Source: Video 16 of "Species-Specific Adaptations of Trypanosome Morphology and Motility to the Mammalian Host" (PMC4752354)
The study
The authors use high-speed light microscopy to compare cell motility in four livestock-infecting African trypanosomes (Trypanosoma vivax, T. brucei, T. evansi and T. congolense), in blood from different hosts, in media of different viscosity and among micropillars. In these cells the flagellum is attached along the cell body, from the flagellar pocket near the posterior end towards the anterior end.

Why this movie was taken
It is one of a set used for single flagellar beat analysis. It shows T. vivax strain IL 1392 from an infected sheep, in a fresh, undiluted wet blood film with blood cells around it. There is no fluorescent marker; the image is greyscale transmitted light, in one panel. The white lines were added by the authors: each marks the position of the posterior end of the cell at the start of a flagellar beat. Recorded at 500 frames per second (2 ms apart); no clock is printed, and the file contains repeated frames, so playback timing is not real time. Scale bar 5 µm.

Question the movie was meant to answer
How do the flagellum and cell body of this parasite move in sheep blood, and what are its swimming speed and beat frequency?

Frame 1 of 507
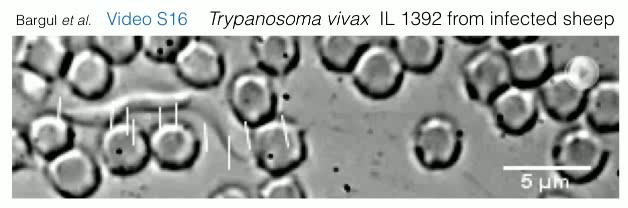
The system is a single bloodstream *Trypanosoma vivax* swimming in the plasma between sheep red cells. Its motor is one flagellum: a dynein-driven 9+2 axoneme stiffened by a paraflagellar rod and tethered along the cell body, so each bend also deforms the microtubule-supported body. In trypanosomes generally, forward swimming comes from waves that start at the anterior flagellar tip and run toward the posterior base, drawing the cell forward tip first; reversed, base-to-tip waves are associated with turning (in *T. brucei*, PMC3499580).

Here the parasite lies stretched out between groups of red cells, its thicker body gently curved and its thin anterior part bending down toward a neighbouring red cell, where it is lost from view. The posterior end sits near the first author-drawn line, and the other lines run in the anterior direction, so the authors tracked net progress that way. The line spacing varies from about 0.35 to 3 µm, so advance per beat is uneven, perhaps because red cells obstruct or offer something to push against. A still frame cannot show beat direction or speed.

The red cells span only about 2.5–3 µm against the scale bar, whereas sheep red cells are usually 4–5 µm (PMC5057034), so absolute distances and speeds need caution.

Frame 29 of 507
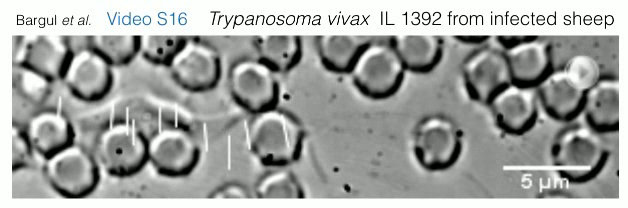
The flagellum is driving a tip-to-base wave, the beat direction associated with forward swimming. The downward bend just behind the red-cell pair moves steadily toward the posterior and flattens, until that stretch rises toward the contact between the two cells. The body's crest also slides rearward, so the wave continues into the thicker body, as expected with the axoneme attached along it. Dynein activity probably switches sides along the axoneme to carry these bends.

Beyond the red cells, the thin anterior part emerges past the last line and sweeps downward, starting the next bend. The flagellum therefore already passes over, under or between the two cells.

The posterior end leaves the first line and moves forward by about 1 µm as it swings down, so the wave is already producing net travel while the bends themselves cover several micrometres. The two red cells shift by about half a micrometre as the flagellum swings past, suggesting it pushes on them directly or through the plasma. Repeated frames prevent a beat-frequency estimate here.

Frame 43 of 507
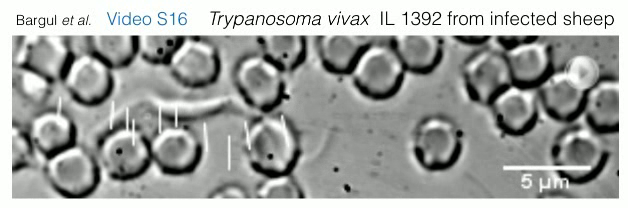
The parasite sends its next bend through the narrow gap between the two red cells, and the wave still travels tip to base. A fresh crest forms where the flagellum emerges behind their contact and moves toward the posterior, so the stretch that had been rising toward the gap now peaks before it and dips into it. Beyond the gap, the free anterior part reverses its sweep: it swings from pointing down to a faint arc curling up beside the lower red cell, probably partly out of focus.

The two red cells yield as this happens. They edge apart, and the lower one lengthens and becomes pointed toward the gap, with a streak across it that may be the flagellum passing over or under it. Direct contact probably adds to fluid forces here.

The middle of the body gains contrast and looks thicker, which could mean it is rolling or shifting in depth. The rear keeps moving, by roughly another half a micrometre or more, as it slides down beside the lower left red cells, so the cell advances while its front squeezes into the gap.

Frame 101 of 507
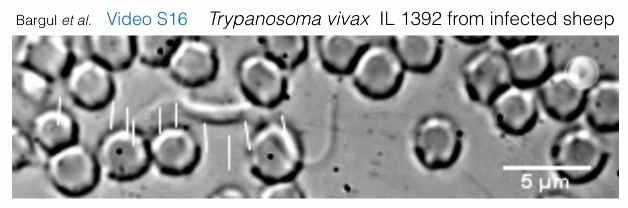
The flagellum completes roughly one full beat, and the cell makes its clearest advance so far. The waves still run tip to base. Beyond the red cells, the free anterior part swings upright, arches over, reaches down and forward, then drops into a trough beside the lower cell with its tip rising again. It ends nearly upright, close to its pose early in this interval, so dynein-driven bending has probably passed through one cycle at the tip.

Behind the gap, the body dips deeply against the lower red cell; this trough then shifts rearward and flattens, so the attached axoneme bends the whole cell.

The lower red cell is pushed aside and rounds up during the deep dip, recoils by about 0.8 µm toward its neighbour into a pointed shape, then separates again. This reversible yielding fits an elastic membrane skeleton loaded by contact or fluid forces.

The visible rear moves forward by 2–3 µm and passes the second line, while the thick body reaches the gap. It goes in steps, pausing near that line while the tip arches over and moving again as the tip drops and curls up, so thrust is probably uneven through the beat.

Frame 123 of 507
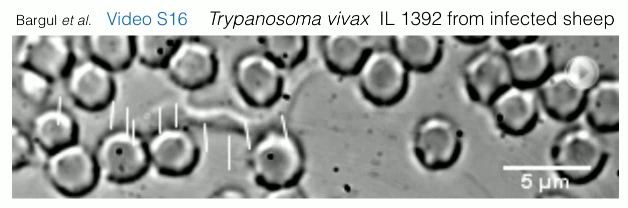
The parasite carries the anterior trough back into the gap between the two red cells, so the beat is still running tip to base. The bend that lay beside the lower red cell slides rearward by roughly half the scale bar, crossing that cell's upper edge and ending as a dip at the gap entrance. Behind it, a fresh crest forms on the body as the broad body trough flattens. Ahead of it, the free flagellum straightens and leans forward toward the upper red cells.

The streak over the lower cell moves to its rim and disappears as the flagellum shifts, supporting passage over or under it. The cell then looks rounder and sits slightly farther from the gap. Some of the pointed shape I earlier attributed to elastic deformation was therefore probably optical overlap.

The body's two edges separate, with the bright edge bending more sharply than the lower one. Rolling could expose the flagellum along one side, but a focus change is also possible. The posterior end shows no clear advance.

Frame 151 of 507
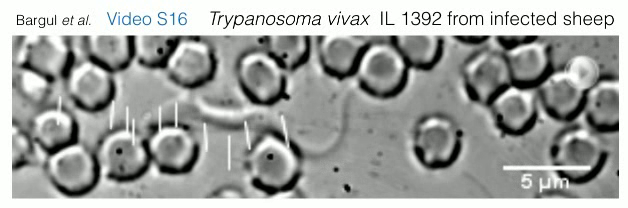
The flagellum has started and propagated another beat, still tip to base, as expected for forward swimming. The free anterior part leans over into an arch, and the arch's crest runs back toward the gap while the tip drops and reaches forward. The tip then swings upright beside the next pair of red cells, and the trough behind it slides back against the lower red cell. This nearly repeats the pose at the end of the last full cycle, suggesting a fairly regular rhythm of about 50 file frames, not convertible to hertz because frames repeat.

When the crest enters the gap, the front of the body lifts against the upper red cell, which shifts back slightly and then returns. The body itself settles into one shallow curve, probably because its microtubule corset resists the tight bends seen in the thin anterior part.

The red cell nearest the upright tip moves away slightly, consistent with pushing by contact or flow. Net advance remains unclear, since the posterior end is faint.

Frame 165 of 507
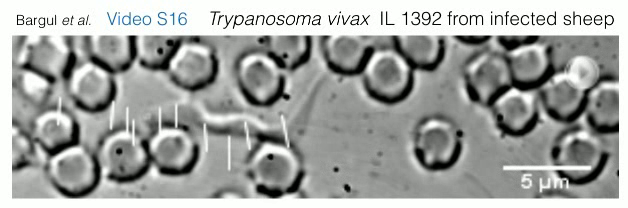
The flagellum carries its anterior trough back into the gap, so the beat is still tip to base. The bend beside the lower red cell travels rearward by nearly half the scale bar, while the free part ahead of it unbends and leans forward toward the upper red cells. This nearly repeats the pose from about 42 file frames ago, in line with the roughly 50-frame rhythm noted earlier.

The body does not stay in one shallow curve: its front crest moves rearward and the trough follows, giving an S shape. The microtubule corset therefore probably limits, rather than blocks, bending of the body by the attached axoneme.

As the trough enters, the lower red cell is pushed away by a few tenths of a micrometre. The two upper red cells near the tip also shift away slightly, consistent with contact or plasma flow. The free part looks broader near the gap, perhaps from twisting or defocus. The posterior end shows no clear advance.

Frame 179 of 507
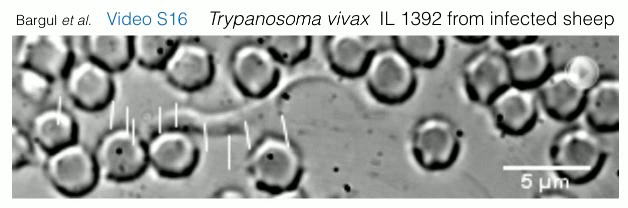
The flagellum begins another tip-to-base beat, repeating the arching stroke of the previous cycle. The free anterior part leans farther forward, curls over and turns its tip down beside the next red cell pair. Meanwhile the trough at the gap moves rearward and broadens into the body. The flagellum just ahead of it lifts off the lower red cell and swings up along the upper one. This switch in bend direction probably reflects dyneins becoming dominant on the opposite side of the axoneme.

The body's S shape relaxes into one shallow trough with a rear crest, so its single-curve shape is probably a recurring phase of the beat.

The red cells are both displaced upward, which means opposite things for the gap: the upper one moves away from it by about 0.5 µm on the scale bar, while the lower one returns toward it by about 0.2 µm. This fits alternating side loads from contact or dragged plasma. The faint posterior end shows no clear advance.

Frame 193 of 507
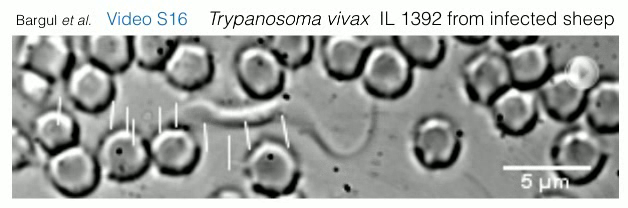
The flagellum completes the down-and-up part of its tip stroke, and the whole cell moves forward again after a near standstill. The free anterior part reaches down, then curls upright beside the next red cell pair, leaving a deepening trough in the open plasma. The arch behind it runs back about 2 µm on the scale bar into the gap, so the beat remains tip to base.

The thick body slides farther into the gap beneath the upper red cell, and its visible rear end shifts forward by 0.7–1 µm. Because the bends run rearward, this forward shift probably reflects real travel, pulled by drag on the flagellum as it pushes plasma back, though the faint rear end could be partly a focus effect. Progress again comes while the tip drops and curls up, as it did at the first passage through the gap, which supports an advance concentrated in part of the beat.

The upper red cell lengthens slightly and shifts forward by about 0.3 µm, probably dragged by the passing body. The body gains contrast along both edges, consistent with rolling or rising into focus.

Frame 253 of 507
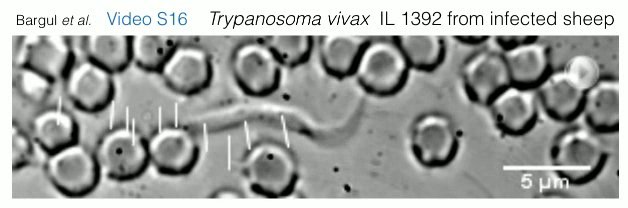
The parasite runs one full tip-to-base beat in open plasma, and matching poses now give a fairer measure of its progress. The trough ahead of the gap slides about 3 µm back into the body as the free flagellum straightens and leans forward onto the next upper red cell. The flagellum then arches beneath that cell, and the tip drops and curls upright again, cutting a new trough that has started rearward by the end.

The upright pose returns after about 50 file frames, much as it did among the red cells, so neighbours apparently do little to set the rhythm; axonemal dynein control probably does. At that matched pose the trough and tip sit roughly 0.6–1 µm farther forward, suggesting a small net advance in this beat, much less than the wave travels. The faint rear gains about 1 µm over the interval, in line with this.

The upper red cell near the tip shifts forward by a few tenths of a micrometre as the flagellum leans on it, then returns as the tip swings beside it, consistent with alternating push and plasma drag.

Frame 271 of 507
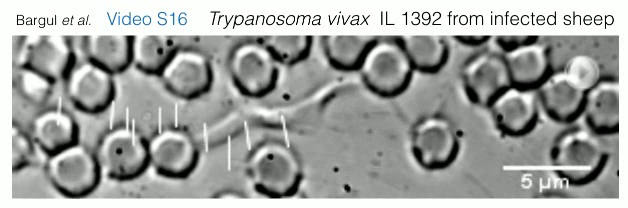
The flagellum drives its open-plasma trough back into the body, keeping the tip-to-base beat. The trough moves rearward by about 3 µm on the scale bar, while the free part ahead unbends, leans onto the upper red cell and begins to arch against it. A faint line emerges beyond that cell and reaches toward the lone lower one. It is probably the tip passing over or under the red cell, so the "upright tip" in earlier notes may have been only its visible part.

The bend continues through the body: the front dips, while the rear swings toward the lower red cells. The visible rear end also shifts forward by nearly 1 µm to about the seventh line, supporting real travel, although part of this may be swing or defocus.

The flagellum's two edges spread into a wedge, probably from twisting or out-of-plane bending. The upper red cells shift forward by a few tenths of a micrometre, consistent with contact or plasma drag.

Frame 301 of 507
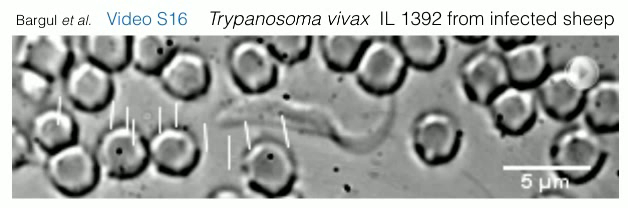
The flagellum completes the next down-and-up tip stroke, and the tip-to-base wave now rocks the whole body. The free part arches beneath the upper red cell, reaches down toward the lone lower one and curls upright. This cuts a deep trough, which then slides about 2 µm rearward. The arch behind it runs back into the body, so the rear swings up while the front tips down. An upright pose returns about 48 file frames after the last, close to the earlier rhythm.

The faint line seen previously is now continuous with this arch, supporting its identification as the anterior flagellum.

The visible rear end moves forward by nearly 1 µm, passing the seventh line as the tip drops and curls up. Its sideways swing is of similar size, so part of this may be rotation of the rear. The body broadens and its edges separate, probably by rolling around the attached flagellum, though defocus could contribute. The upper red cell recoils by about 0.3 µm after the flagellum leaves its underside, consistent with released contact or reversed plasma drag.

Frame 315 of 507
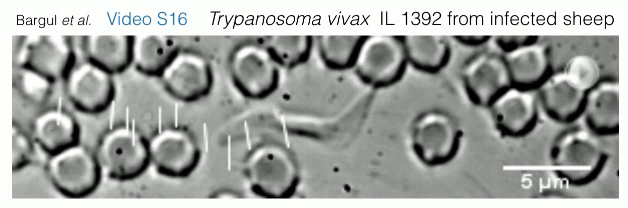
The flagellum carries the open-plasma trough back into the body, so the beat stays tip to base. The trough moves rearward by about 2 µm on the scale bar and becomes shallower, while the curled-up free part straightens and leans forward onto the upper red cell. The body follows: its front flattens, and its rear swings about 1 µm down toward the lower red cell. The rear end gains little forward distance, so this phase is mostly bend transmission.

The free part again opens into a wedge, at about the same beat phase as one cycle earlier. This recurrence favours a regular twist or out-of-plane bend over chance defocus; one edge may be the flagellum and the other the thin, ribbon-like body attached to it.

The upper red cell is displaced away by about 0.5 µm as the flagellum leans in, repeating the push-and-recoil seen before. Its pointed lower rim is probably partly optical overlap with the flagellum.

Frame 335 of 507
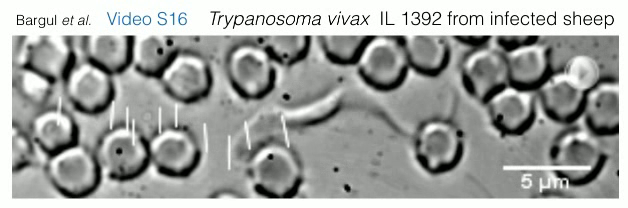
The flagellum starts another tip-to-base beat, and its anterior part now works around the lone lower red cell. The arch forms beneath the upper red cell, peels off it and moves rearward by about 2 µm on the scale bar. Ahead of it, the flagellum descends to the lone cell, and a faint line beyond that cell swings toward upright. This line is probably the tip, having passed over or under the cell, so a new trough is partly hidden there.

The wedge closes from front to back as the arch arrives, supporting a twist or out-of-plane bend that travels with the wave. The front of the body then lifts while the rear swings down beside its lower neighbour. The visible rear reaches about the eighth line, a forward shift near 1 µm, though swing and defocus contribute.

The upper red cell recoils by about 0.3 µm and regains its round rim once the flagellum leaves, supporting optical overlap as the cause of its point.

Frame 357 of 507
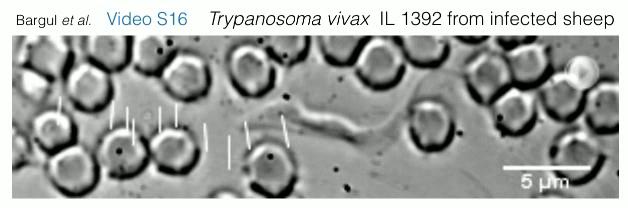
The flagellum pulls its partly hidden trough out from behind the lone red cell, confirming that the faint line beyond that cell was the anterior flagellum. The beat remains tip to base: the trough travels about 2 µm on the scale bar toward the body. Ahead of it, the upright part shifts rearward, and its far end arches forward toward the next red cell group.

The lone red cell is carried about 1 µm toward the upper red cells, mostly late in the interval, as the flagellum beside it changes from descending to rising. This is a larger displacement than those seen earlier, and its direction fits contact or plasma drag from the upward-swinging flagellum.

The wedge reopens at the same beat phase for a third time, strengthening the case for a regular twist or out-of-plane bend. The attached body rocks again, front down and rear up. The rear now lies near the ninth line, but its swing and faintness leave the net advance uncertain.

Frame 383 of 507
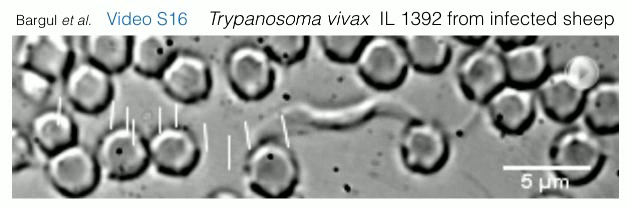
The flagellum begins another tip-to-base beat, and its downstroke now drives the lone red cell back the way it came. The upright anterior part leans forward and arches over this cell, then the arch flattens and runs rearward toward the body. A faint line, probably the tip, reappears beyond the cell and rises toward the next group. This resembles the pose about 48 file frames earlier, so the rhythm still holds.

The lone cell drifts only a few tenths of a micrometre until the arch meets its upper rim, then is driven away, ending about 1.3 µm lower and looking smaller and rounder. That timing favours a direct push over drag alone, although the flagellum also overlaps the rim, and tilting could alter the cell's outline.

The wedge closes from front to back as the arch passes, again fitting a twist that travels with the bend. The body's front lifts into a shallow S while its faint rear swings down beside the lower red cell of the old gap, just past the ninth line. The rear gains about half a micrometre at most, so most of this interval is bend transmission.

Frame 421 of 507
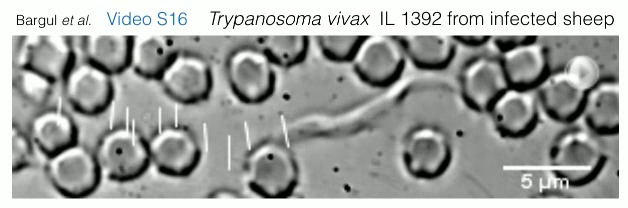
The flagellum carries another trough tip to base, this time over the lone red cell instead of behind it. The tip swings upright, so the trough forms in full view along the cell's upper rim and runs roughly 4 µm rearward into the body. The upright part then leans forward and arches beneath the upper red cell, with its far end reaching the next group.

The lone cell moves about 0.7 µm farther away as the descending flagellum presses on its rim, then recoils by about 0.5 µm as the flagellum rises off it, and settles. This return is less than half the upward carry of the previous cycle, when the flagellum lay beside or under the cell. Contact therefore probably did much of that work, with plasma drag or elastic recoil supplying the smaller return seen here.

The wedge reopens at the same phase and closes from the front as the new arch arrives, again fitting a travelling twist. The attached body straightens from its S shape and tilts upward toward the anterior. Its faint rear, partly lost against the red cell behind it, moves from near the ninth line to just short of the tenth, an advance of about 1 µm.

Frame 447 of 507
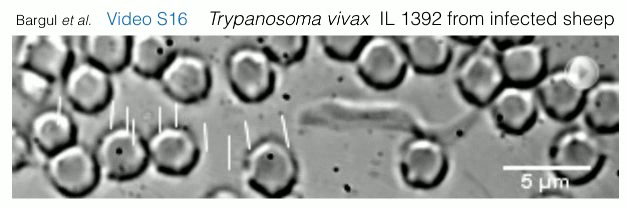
The flagellum begins the next tip-to-base beat, and its stroke now works between the lone red cell and the next group. The arch peels off the upper red cell and runs about 3 µm rearward to the front of the body. Ahead of it, the anterior part reaches down, then curls up beside the group, cutting a new trough in open plasma. The pose nearly repeats after about 50 file frames, so the rhythm persists.

The lone cell barely moves until the flagellum meets its upper rim, then shifts away by about 0.5 µm, again favouring a contact push. The nearest cell of the group dips slightly as the tip sweeps down and rises about 0.5 µm as it curls up, becoming pointed; contact, drag or overlap with a hidden tip could contribute.

The attached body levels out and its edges spread apart, consistent with rolling. Its rear clears the red cell behind it and moves forward by a little over 1 µm, ending about 0.7 µm past the last line. This is one of the larger gains per stroke, and it again falls while the tip drops and curls up.

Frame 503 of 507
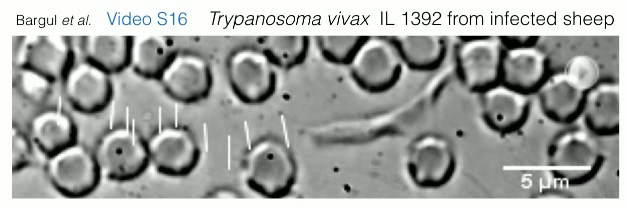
The flagellum carries its last open-plasma trough tip to base and into the body. The bend broadens into one shallow curve, while the free part straightens and leans up between the upper red cell and the next group. The wedge opens, then closes from the front, again fitting a travelling twist.

The nearest cell of the group moves away by nearly 1 µm and changes from pointed to blunt as the flagellum slides along its rim. Its lower neighbour shifts about 0.5 µm toward the parasite, so contact probably rearranges the group.

The rear swings down and forward by about half a micrometre, now clearly past the last line. The ten lines span roughly 13 µm over nine beats, or about 1.45 µm per beat by the scale bar, so the 0.6–1 µm of the single open-plasma beat measured earlier lay below the average. From about frame 471 the image is only repeated, since the red cells also freeze; this shows no stalled beat.

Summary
One *Trypanosoma vivax* swims flagellar tip first between sheep red cells. Dynein-driven bends, probably switching sides of the axoneme, start near the anterior tip and run toward the posterior. Because the flagellum is attached, each bend also deforms the body, which is stiffer and bends less than the thin anterior part. Drag on these rearward waves probably pulls the cell forward; I saw no wave reversal.

From file frame 1 to about 100, the parasite threads its anterior past two red cells and its rear advances about 4–5 µm, with about 3 µm in the first beat. From about 100 to 180 the rear almost stops while the body works at the gap. It moves on around 180–193, then beats in open plasma until about 315, gaining 1 µm or less per beat. From about 330 to 447 the flagellum works around a lone red cell and pushes it repeatedly. By 471, when the file freezes, it has reached the next group, with its rear past the last line. Matching poses recur about every 48 file frames, giving roughly ten beats. Neighbouring red cells shift by up to about 1.3 µm and often recoil, while the parasite keeps its rhythm.

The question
The movie answers this partly. The movement is clear: tip-to-base waves, a rocking body and forward travel (frames 1, 101, 193, 253, 357, 447). The ten lines span about 13 µm over nine beats, or about 1.45 µm per beat. True speed and frequency cannot be read from this file. About 37 of every 48 file frames are distinct images. If no recorded frame was dropped, one beat lasts at most about 74 ms, so the beat is at least about 13 Hz and the speed at least about 19 µm/s by the scale bar. *T. brucei* beats at about 18 Hz when swimming forward (PMC3499580), so this bound is plausible. The parasite's visible contour is about 17 µm. The red cells measure under 3 µm by the bar, against the usual 4–5 µm (PMC5057034) and about 5–6 µm in the companion sheep-blood movie, so distances and speeds may be underestimated, perhaps by half or more.

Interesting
1. Beat rhythm and step size seem uncoupled. Poses recur about every 48 file frames, yet line spacing ranges from about 0.35 to 3 µm. The axoneme may set the rhythm while obstacles and body rotation set the advance. Within several beats the rear also moves in steps, mainly as the tip drops and curls up (about 87–101, 186–193, 277–295, 431–447). Confidence is moderate, since the rear is faint and swings. Test: track whole cells in original recordings, with and without red cells.

2. The flagellum opens into a wedge at a recurring beat phase, closing from the front as the next arch arrives (clear from about 213 to 471). This could be a twist travelling with the bend. Confidence is moderate; defocus could mimic it. Test: high-speed holographic or multi-plane imaging with a labelled flagellum.

3. The lone red cell is carried up by about 1.2 µm (335–357), then pushed back (373–395), and one cycle later recoils by only about 0.5 µm (395–416). The difference may depend on which side the flagellum lies, so contact may matter more than plasma drag, perhaps helping the parasite move through crowded blood. Confidence is low to moderate, as depth is unknown. Test: add tracer beads to map flow, and vary haematocrit.

